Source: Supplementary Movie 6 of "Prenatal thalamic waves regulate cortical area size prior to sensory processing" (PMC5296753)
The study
The authors image calcium activity in slices of embryonic mouse thalamus, alter the sensory input or electrical activity of single thalamic nuclei, and examine what happens in the other nuclei and in the cortex.

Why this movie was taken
It shows the thalamus of an E17 embryo whose two eyes were removed in utero at E14.5, before retinal axons reach the thalamus ("embBE"). The acute slice (300–350 µm thick) is loaded with Cal520, a dye that brightens when calcium rises; no drug or stimulus is mentioned for this movie. Signal is shown in pseudocolour, with dark blue as low. Single panel. Labels mark the dLGN (visual nucleus, dashed outline) and the VPM (somatosensory nucleus, not outlined). Frames were taken 250 ms apart; the accelerated movie represents 2 min of real time. The file seems to contain each frame about twice. No clock or scale bar is visible in the frames seen.

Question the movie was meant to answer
Without eyes, what calcium activity occurs in the dLGN and VPM, how often, where does it begin, and how far does it extend?

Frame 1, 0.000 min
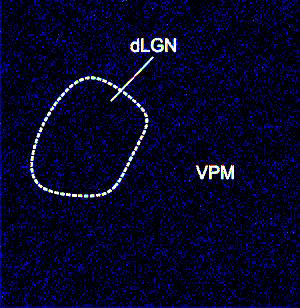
The thalamus of an E17 mouse embryo holds the neurons that will relay each sense to the cortex: the dLGN, normally the target of retinal axons, and its neighbour the VPM, which receives whisker and face signals through the brainstem. By this age thalamic axons are reaching the cortex, well before eye opening or active whisking. Work in embryonic slices shows that thalamic neurons already fire spontaneously, in calcium waves that can cross nuclear borders; gap junctions probably help synchronise them. Depolarised neurons admit calcium through voltage-gated channels, and Cal520 brightens as it binds that calcium, so the dye reports population firing indirectly.

Here the eyes were removed at E14.5, so the dLGN developed without retinal axons. An acute slice also cuts off distant inputs, so any activity must arise from circuits within the slice, and a difference from normal would reflect how the thalamus developed without the eyes.

At this moment both nuclei are silent at the population level: Cal520 signal is low and speckled inside the dLGN outline, around the VPM and beyond, with no coherent active group of cells. One quiet frame fits the pause between events and says nothing yet about their frequency; isolated single-cell activity could be hidden in the noise.

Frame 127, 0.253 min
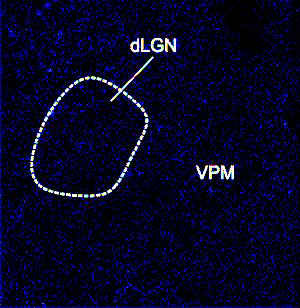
A small cluster of neurons, probably inside the VPM on the side facing the dLGN, fired together and then fell silent. Cal520 rose abruptly there at about 0.14 min, reached its greatest strength and extent within about a quarter of a second, spanning roughly two-fifths of the dLGN's length, then shrank to a weak core by 0.17 min and was lost by about 0.22 min. The VPM has no outline, so assigning these cells to it is tentative.

The likely sequence is that a few neurons depolarised and recruited close neighbours, probably through gap junctions or local synapses. Calcium entered through voltage-gated channels and was then pumped out or sequestered. The rise took a fraction of a second and the decay several seconds, so the dye's fading reflects this clearance and probably outlasts the firing itself.

The burst stayed local: no comparable rise appeared inside the dLGN, and the active patch stopped short of its border. Recruitment probably failed because too few cells were active or coupled. The slice is therefore healthy enough to generate spontaneous activity, but one small event cannot show whether eye loss altered its frequency or spread.

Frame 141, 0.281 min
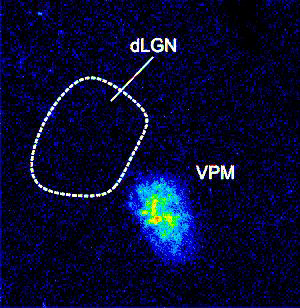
A second, much stronger burst has started on the VPM side of the border, about 8 s after the first began. Cal520 is at baseline until 0.273 min, rises in a compact group of neurons near the lower dLGN corner by 0.277 min, and by 0.281 min fills an elongated patch roughly three-quarters as long as the dLGN. The patch grows outward on all sides while its brightest cells stay near the origin, so early-firing neurons are still accumulating calcium as neighbours join.

Recruitment within about half a second is too fast for a typical glial calcium wave and suggests electrical spread between depolarising neurons, probably through gap junctions, with voltage-gated calcium entry in each cell. The dim fringe may be partly scattered light from deeper cells.

The active edge now approaches the dLGN outline, but the dLGN remains silent. Whether the burst will cross is undecided, since it is still growing.

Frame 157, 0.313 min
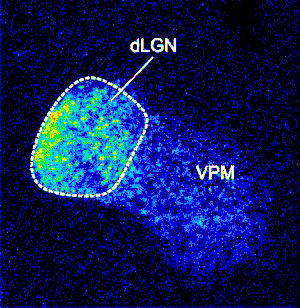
The burst has become a wave that crossed from the VPM into the dLGN, so dLGN neurons without retinal axons can still be recruited by their neighbour. By 0.289 min neurons across the VPM were active and the front had entered the adjoining side of the dLGN; by 0.293–0.297 min it had engaged nearly the whole dLGN while VPM calcium was already falling. Activation took about a second, and clearance is slower: at 0.313 min the VPM still shows about a third of its peak Cal520 rise and the dLGN just over half.

Within the dLGN, the side facing the VPM dims first and the far margin stays brightest, as expected if those cells fired last, though denser cells or dye there could contribute.

The wave stops at the outer dLGN margin, probably because cells beyond belong to other tissue and are poorly coupled or less excitable. The first burst's cells lie inside the VPM area this wave has filled, so they were probably VPM neurons rather than border cells. Since the border can be crossed, that burst probably stayed local for want of enough active cells. Whether eye loss promotes such crossings requires comparison with control slices.

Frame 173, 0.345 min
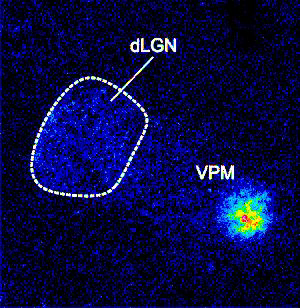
VPM neurons have started a third burst from a new site, at the side of the VPM farthest from the dLGN. They were quiet at 0.335 min, and about 0.6 s later a compact group shows high Cal520 signal with a weaker surround, so many cells admitted calcium almost together. The earlier bursts began near the dLGN border, so no single fixed pacemaker starts them all; several small groups can probably reach threshold first.

This burst comes only about 4 s after the wave began, while the dLGN is still clearing its last calcium. The residual signal from that wave had reached at least part of this area, so any refractory period there is short, or these cells were only weakly recruited and recovered early. In developing networks, recently active tissue often resists re-excitation, which could confine this burst. One frame cannot show whether it will spread, and the dLGN shows no new rise.

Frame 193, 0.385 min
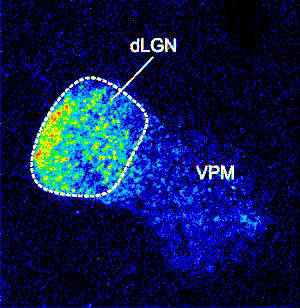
The third burst has become a second wave through both nuclei: VPM neurons recruited their neighbours from the far side of the nucleus to the dLGN border, then the dLGN itself. Cal520 was high across much of the VPM at 0.353 min, reached the border at about 0.359, filled the VPM-facing part of the dLGN at 0.365 and nearly all of it at 0.369, crossing both nuclei in about 1.7 s. VPM calcium fell while the front advanced with undiminished signal, so each group probably regenerated the depolarisation, which argues against calcium simply diffusing.

The far dLGN margin brightened further between 0.369 and 0.373 min while the VPM-facing side was already dimming, supporting the view that its cells fire last. Both nuclei are now clearing calcium, the VPM ahead.

The refractory confinement I suggested did not occur: dLGN neurons fired again about 4.5 s after the first wave. Both waves began in the VPM and stopped at the outer dLGN margin; the dLGN has not yet initiated one.

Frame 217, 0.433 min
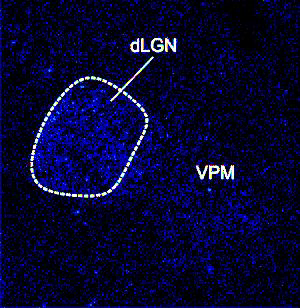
Neurons in both nuclei are returning to rest: no new group fires over these 3 s, and the calcium admitted during the second wave is being cleared. Cal520 signal in the dLGN falls in place, steeply over the first second and then more slowly, until only a slight elevation remains at 0.433 min. With no moving front, this is probably each cell pumping calcium out or into internal stores, slowed somewhat by calcium bound to the dye.

The far dLGN margin keeps the highest signal until about 0.417 min, as expected of the last cells recruited. In the VPM, a small patch at the far side, close to where this wave began, also lingers. Those cells fired early, so late firing cannot explain it; they may have taken in more calcium or fired longer.

The wave did not rebound from the outer dLGN margin into the VPM, which fits a brief refractory period behind the front. So far, about 26 s have brought one local burst and two waves crossing both nuclei.

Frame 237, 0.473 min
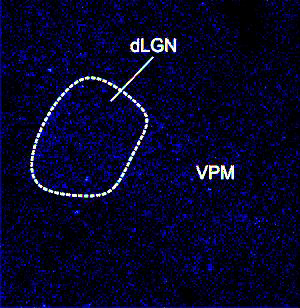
Neurons in both nuclei have now come to rest: over these 2.4 s no group fires, and dLGN cells clear the last calcium left by the second wave. The slight Cal520 elevation inside the dLGN shrinks gradually and nearly matches the surrounding tissue by 0.473 min, about 6 s after the wave filled the nucleus. The faint residue on the far side of the VPM fades too.

This tail lasts far longer than the roughly one second the wave took to engage the dLGN, so it probably reflects slow calcium extrusion and release from the dye rather than continued firing.

About 7.7 s have passed since the third burst began, already longer than the 4 s between the two wave onsets, so the events are irregularly spaced. The dLGN's silence as it recovers is consistent with it depending on the VPM for recruitment, but this pause is too short to show that it cannot start its own events.

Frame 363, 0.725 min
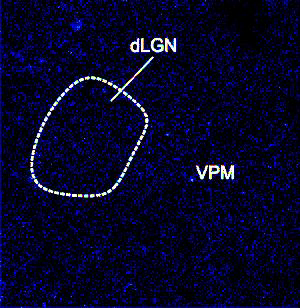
The VPM and dLGN stay silent over these 15 s, while tissue beyond the outer dLGN margin produces a strong synchronous event of its own. At 0.533 min, with both nuclei quiet, a group of cells near the edge of the imaged area fires. Within half a second Cal520 is high along a thin, curved band whose visible part is about 0.7 times the dLGN's length and which runs out of the field. The band is brightest at about 0.541 min, as strong as a thalamic burst, then fades in place and is near baseline by about 0.585. A curved cell layer here, about half a dLGN length from the dLGN, is probably the developing hippocampus, though nothing labels it.

This event did not recruit the dLGN. Cells beyond the margin can therefore be highly excitable, so lack of coupling between the two tissues is the likelier reason that the thalamic waves stop there. A few small, cell-sized or slightly larger signals follow in the same region.

Neurons in the dLGN finish clearing their calcium. No group fires in the VPM or dLGN, and about 23 s have passed since the third burst began, so the two closely spaced waves look like a cluster followed by a longer pause.

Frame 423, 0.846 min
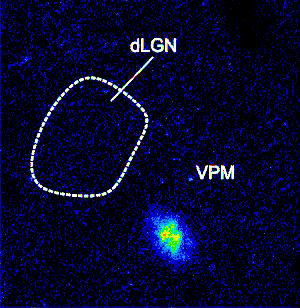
VPM-side neurons have broken the silence with a fourth burst, about 30 s after the third began. They were quiet at 0.842 min, and a quarter of a second later a group spanning roughly half the length of the dLGN shows raised Cal520, with a strong core and a weaker fringe. As before, many neighbours probably depolarised almost together and admitted calcium. No smaller rise preceded it there, so the pause gave no visible warning.

The active cells lie off the lower dLGN corner, in the VPM or at its lower edge, separated from the dLGN outline by quiet tissue about a third of a dLGN length wide. All four thalamic bursts have thus begun on the VPM side, while the dLGN has started none, even after a pause far longer than the 4.5 s after which it could fire again. Refractoriness is therefore an unlikely reason for its silence; weaker intrinsic drive is possible.

With onset intervals near 8, 4 and 30 s, the rhythm is irregular. Whether this burst will spread is open, but the tissue has had ample time to recover.

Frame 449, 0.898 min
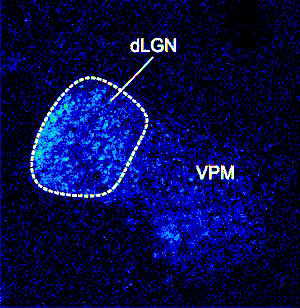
The fourth burst has become a third wave through both nuclei. By 0.854 min VPM neurons had recruited most of their nucleus up to the border while the dLGN was still quiet. Within about 0.6 s nearly the whole dLGN was active and VPM calcium was already falling. Such speed again fits depolarisation regenerated from cell to cell, probably through gap junctions, followed by voltage-gated calcium entry.

Cells at the far dLGN margin brightened further at 0.872 min as the VPM-facing side dimmed, so late firing contributes to their lingering signal. Both nuclei are now clearing calcium, and the wave again stopped at the outer margin.

The residual Cal520 in the VPM is highest where this burst began, as it was near the previous origin. The initiating cells therefore probably fire longer or take in more calcium. Three of four bursts have now invaded the dLGN without retinal axons, all from the VPM side; whether eye loss favours this still needs controls.

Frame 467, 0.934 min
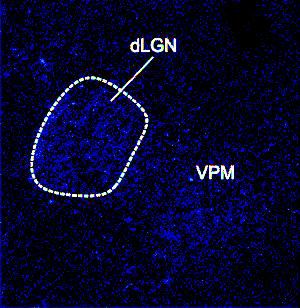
Neurons in both nuclei are returning to rest after the third wave. Over these 2.2 s no new group fires, and cells clear the calcium they admitted. Cal520 in the dLGN falls in place, with the steepest drop in the first 0.4 s. By 0.934 min, about 4 s after the wave filled the nucleus, only a slight elevation remains. The dLGN looked much the same at this stage after the second wave, so clearance, slowed by the dye, is probably similar from wave to wave.

The far dLGN margin again dims last, staying brightest until about 0.922 min, and the VPM patch near this burst's origin fades into a faint residue. Beyond the outer dLGN margin, a cell-sized signal at 0.928–0.934 min is probably a single cell active on its own.

About 5 s have passed since the fourth burst began, so no second wave has followed at the 4 s interval seen earlier. The VPM does not always fire its waves in close pairs.

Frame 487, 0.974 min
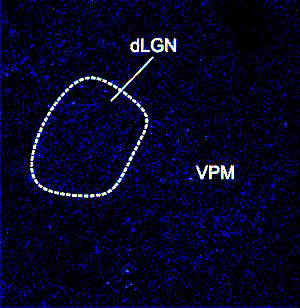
Neurons in both nuclei have now returned to rest: over these 2.4 s no group fires, and the dLGN clears the last calcium from the third wave. Its slight Cal520 elevation, still visible at 0.948 min, then sinks in place until the nucleus barely differs from its surroundings at 0.974 min, between 6 and 7 s after the wave filled it. Recovery after the second wave took about as long, so the calcium load and its clearance are probably similar each time. The faint VPM residue near the burst's origin also disperses.

Isolated cells remain active. The one beyond the outer dLGN margin fades by 0.948 min, while two or three cell-sized signals well below the dLGN persist over the last second or so. These are probably single neurons or glia with raised calcium, and none recruits its neighbours. That fits the idea that a wave needs enough coupled cells to depolarise together, though these cells may lie outside the VPM.

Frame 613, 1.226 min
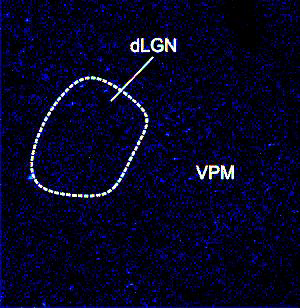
The thalamus has entered another long pause: over these 15 s neither the VPM nor the dLGN shows a group of cells firing together. Neurons in the dLGN clear the last calcium of the third wave, and Cal520 there no longer stands out from the surroundings. Another wave would have left a tail of several seconds, so one was probably not missed, though a brief local burst could have been. About 23 s have passed since the fourth burst began, so long pauses recur between waves, and the dLGN still starts nothing by itself.

One cell-sized signal at the outer lower dLGN margin, which had been building faintly since before the third wave, strengthens slowly through this interval without recruiting neighbours. So gradual a rise is unlike the abrupt one within the waves; it may be a glial cell or an unhealthy neuron. The specks below the dLGN also keep reappearing in place, so some may simply be cells with high resting calcium or dye rather than bursts of firing, as I had left open.

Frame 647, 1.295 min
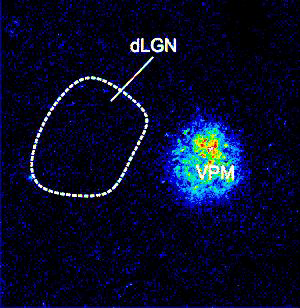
VPM neurons have ended the pause with a fifth burst, about 27 s after the fourth. They were quiet at 1.283 min; a few cells lit at 1.287 min, and within half a second more the active group had grown to a rounded patch about two-thirds as long as the dLGN, as Cal520 rose steeply. No rise in the preceding seconds gave warning, so a few cells probably reached threshold and rapidly recruited coupled neighbours.

The strongest signal stays at the upper side of the group, where the first cells lit, while recruitment has run mostly downward into the VPM. The initiating cells therefore remain the most loaded with calcium.

This origin lies near the upper edge of the VPM, next to where the first, local burst fired and well away from the lower-edge site of the fourth. That strengthens the case for several possible initiation sites rather than one fixed pacemaker.

All five bursts have now begun on the VPM side. Quiet tissue still separates this one from the silent dLGN, so its spread is undecided. Onset intervals of about 30 and 27 s hint at a slower rhythm, but two are too few to establish one.

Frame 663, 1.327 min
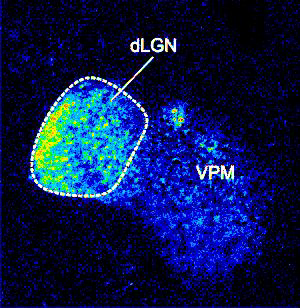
The fifth burst has become a fourth wave through both nuclei, so a start near the upper VPM edge can also recruit the dLGN, although the first burst, beside the same site, did not. VPM neurons carried the front to the border by 1.301 min while the dLGN was quiet; within another 0.6 s nearly the whole dLGN was active, as VPM calcium fell. The far dLGN margin peaked at about 1.317 min and is again dimming last, and the wave again stopped there. Four of five bursts have now invaded the dLGN.

A few cells at the burst's origin keep raised Cal520.

Something new followed: by 1.319 min, after the front had passed, a small cluster between the VPM and the upper dLGN corner brightened sharply. It lies at the upper fringe of the area the waves fill, where Cal520 had risen only weakly at about 1.303 min as the front went by, then tripled about a second later. These cells were probably weakly engaged at first and then fired strongly on their own. Their neighbours did not join, probably because they were still refractory, although sparse coupling at the fringe or too few active cells could also confine them.

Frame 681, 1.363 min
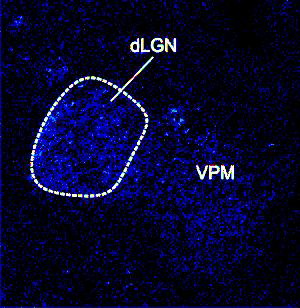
Neurons in both nuclei are returning to rest after the fourth wave: over these 2.2 s no new front forms, and cells clear calcium where they stand. Cal520 in the dLGN falls fastest in the first half second and then progressively more slowly, leaving only a slight elevation about 3 s after the peak. The far dLGN margin dims last again, and the VPM origin fades into a diffuse residue, so recovery closely resembles that after earlier waves.

The small cluster between the VPM and the upper dLGN corner never spreads. It fades in place, resolving into roughly three cell-sized signals that outlast their neighbours. These few cells probably took in more calcium or fired longer; lingering dye signal alone does not prove continued firing. Their failure to recruit fits refractory neighbours, but too few active cells would explain it equally well.

About 4.5 s after the fifth burst began, no new VPM burst has appeared, so this wave has not so far been followed by a close partner.

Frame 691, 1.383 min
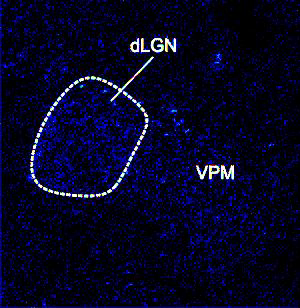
Neurons in both nuclei are finishing their recovery from the fourth wave. About 4 s after its peak, dLGN cells have cleared most of their calcium: Cal520 sinks in place, leaving a slight elevation toward the far margin, and the diffuse VPM residue weakens too. No group in either nucleus fires. The fifth burst began nearly 6 s ago, so the roughly 4 s interval of the earlier close pair has now passed without a partner wave.

As the population signal falls, a few individual cells stand out. Those between the VPM and the upper dLGN corner persist, and two or so cell-sized signals remain just inside the upper dLGN margin; lingering calcium or high resting dye signal could explain either.

Cells outside the nuclei act separately. Two small groups beyond the outer dLGN margin fade, while a new one lights up by 1.375 min on the VPM side, well above the label, and is slightly dimmer at 1.383. None recruits neighbours, so local activity alone is again insufficient to start a wave.

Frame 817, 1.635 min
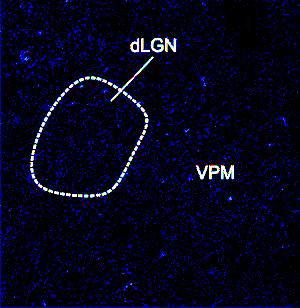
The thalamus has entered a third long pause: over these 15 s no group of cells is seen firing together in the VPM or dLGN. Neurons in the dLGN finish clearing the fourth wave's calcium by 1.425 min, 6 to 7 s after its peak, matching earlier recoveries. About 21 s have passed since the fifth burst began, still short of the previous 27 to 30 s intervals, so this silence is not unusual. A brief local burst could have been missed.

The two cells inside the upper dLGN margin hold their signal throughout, well after the nucleus has recovered, so high resting calcium or dye now seems likelier than a remnant of the wave. The late-brightening cells beside the upper dLGN corner mostly fade, though at least one persists.

Beyond the upper outer dLGN margin, a small group shows raised calcium from about 1.54 min and fades by about 1.61; a second, compact group beside it then brightens, from about 1.60 min. Two neighbouring groups thus take turns rather than firing together, and neither recruits the dLGN. That again fits poor coupling across this border.

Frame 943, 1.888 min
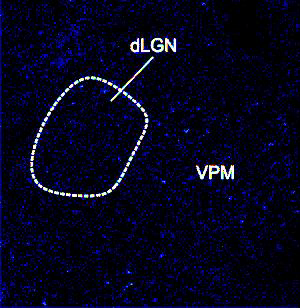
Neurons of the VPM and dLGN stay at rest through another 15 s, making this the longest silence so far: about 36 s have passed since the fifth burst began, against 27 to 30 s before the previous two. No group of cells in either nucleus shows a coherent Cal520 rise, and no wave's lingering tail appears, though a very brief local burst could have been missed. A cell-sized signal in the VPM is raised at about 1.64–1.66 min and fades by 1.74 without recruiting neighbours. The slower rhythm I suggested is therefore loose at best, as expected if each wave waits for enough VPM cells to reach threshold together by chance. The dLGN still starts nothing, even after this long recovery.

The two cells inside the upper dLGN margin and one beside its upper corner keep their signal, supporting high resting calcium or dye. The groups beyond the upper outer margin have gone quiet by 1.677 min, but another small group there lights abruptly at 1.876 min and is already fading at 1.888, about as strong as the earlier ones and again confined.

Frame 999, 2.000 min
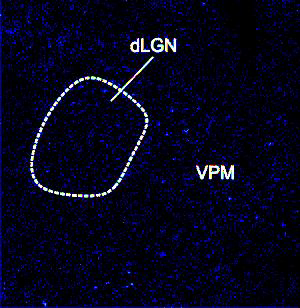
VPM and dLGN neurons remain at rest to the end of the recording, about 43 s after the fifth burst began. No group in either nucleus shows a coherent Cal520 rise, and no wave's tail is seen.

Beyond the upper outer dLGN margin, close to the group that lit at 1.876 min, a few other cells hold weakly raised calcium from about 1.906 to 1.97 min and then fade. This is probably real local activity, and again it does not recruit the dLGN.

Over the 2 min, five thalamic bursts were visible, at irregular intervals, all starting on the VPM side from varying sites. Four became waves that engaged nearly the whole dLGN and stopped at its outer margin. The dLGN was never seen to start one, and the strong event in the curved cell layer outside it did not enter it. Neurons deprived of retinal axons thus remain excitable and share activity with the VPM, probably through gap junctions, but neither that mechanism nor an effect of eye loss can be established without blockers and control slices.

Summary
In this E17 slice, thalamic neurons deprived of retinal axons stay mostly silent, but groups of VPM neurons occasionally depolarise together and admit calcium, reported by Cal520. If enough cells join, each group probably excites the next, perhaps through gap junctions, and the activity crosses into the dLGN. Spread through both nuclei takes one to two seconds, which suggests regenerated depolarisation rather than calcium diffusion.

The first burst, near 0.14–0.22 min, stayed local, inside the area that later waves mark out as VPM. The next four, beginning near 0.277, 0.341, 0.846 and 1.287 min, became waves that filled nearly the whole dLGN while VPM calcium was already falling. The first two came about 4 s apart; long pauses then separated the others, and no burst began in the last 43 s. dLGN cells cleared their calcium over 6–7 s after the later waves, so the dye signal probably outlasts firing. Tissue beyond the outer dLGN margin was active separately, most strongly at 0.533–0.585 min, when a curved cell layer, probably hippocampal, fired together; it recruited neither nucleus.

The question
The movie answers this clearly for this slice. Five thalamic bursts occurred in 2 min, at irregular onset intervals of about 8, 4, 30 and 27 s. All began on the VPM side, at varying sites: the upper VPM (0.140 and 1.287 min), its lower edge (0.277 and 0.846) and the side farthest from the dLGN (0.341). Four invaded nearly the whole dLGN and stopped at its outer margin; the frames at 0.313, 0.385, 0.898 and 1.327 min show the aftermath. The dLGN was not seen to start any.

Origins are approximate because the VPM is not outlined, and brief local events may have been missed. Companion clips from E16.5 control slices show waves crossing between these nuclei in both directions, one of them starting inside the dLGN. Crossing therefore does not depend on eye loss. Those clips last only 7 s and are a day younger, so they cannot show whether eye loss changed how often waves occur or where they begin.

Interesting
First, every burst began on the VPM side, whereas a control dLGN can start a wave. The dLGN without eyes may be less able to initiate, or five events may simply have missed a rare dLGN start. Longer matched recordings would tell, and cutting between the nuclei or stimulating the dLGN directly would test whether it can initiate waves.

Second, two bursts began at neighbouring sites in the upper VPM, yet one stayed local and the other filled both nuclei. The site alone does not decide the outcome; the number of cells recruited in the first half second, or their recent history, may. In a companion slice with the auditory thalamus silenced, even broad VPM bursts sometimes stopped at the dLGN border, so size may not be enough. Repeated focal stimulation of graded strength would test this.

Third, a small cluster between the VPM and the upper dLGN corner, at the fringe of the waves, rose weakly as the front passed and then surged at 1.319 min without spreading. These cells may recover early, or respond late among refractory neighbours. This happened once, so confidence is low. Single-cell recording could identify them, and stimulation at set delays could map refractoriness.

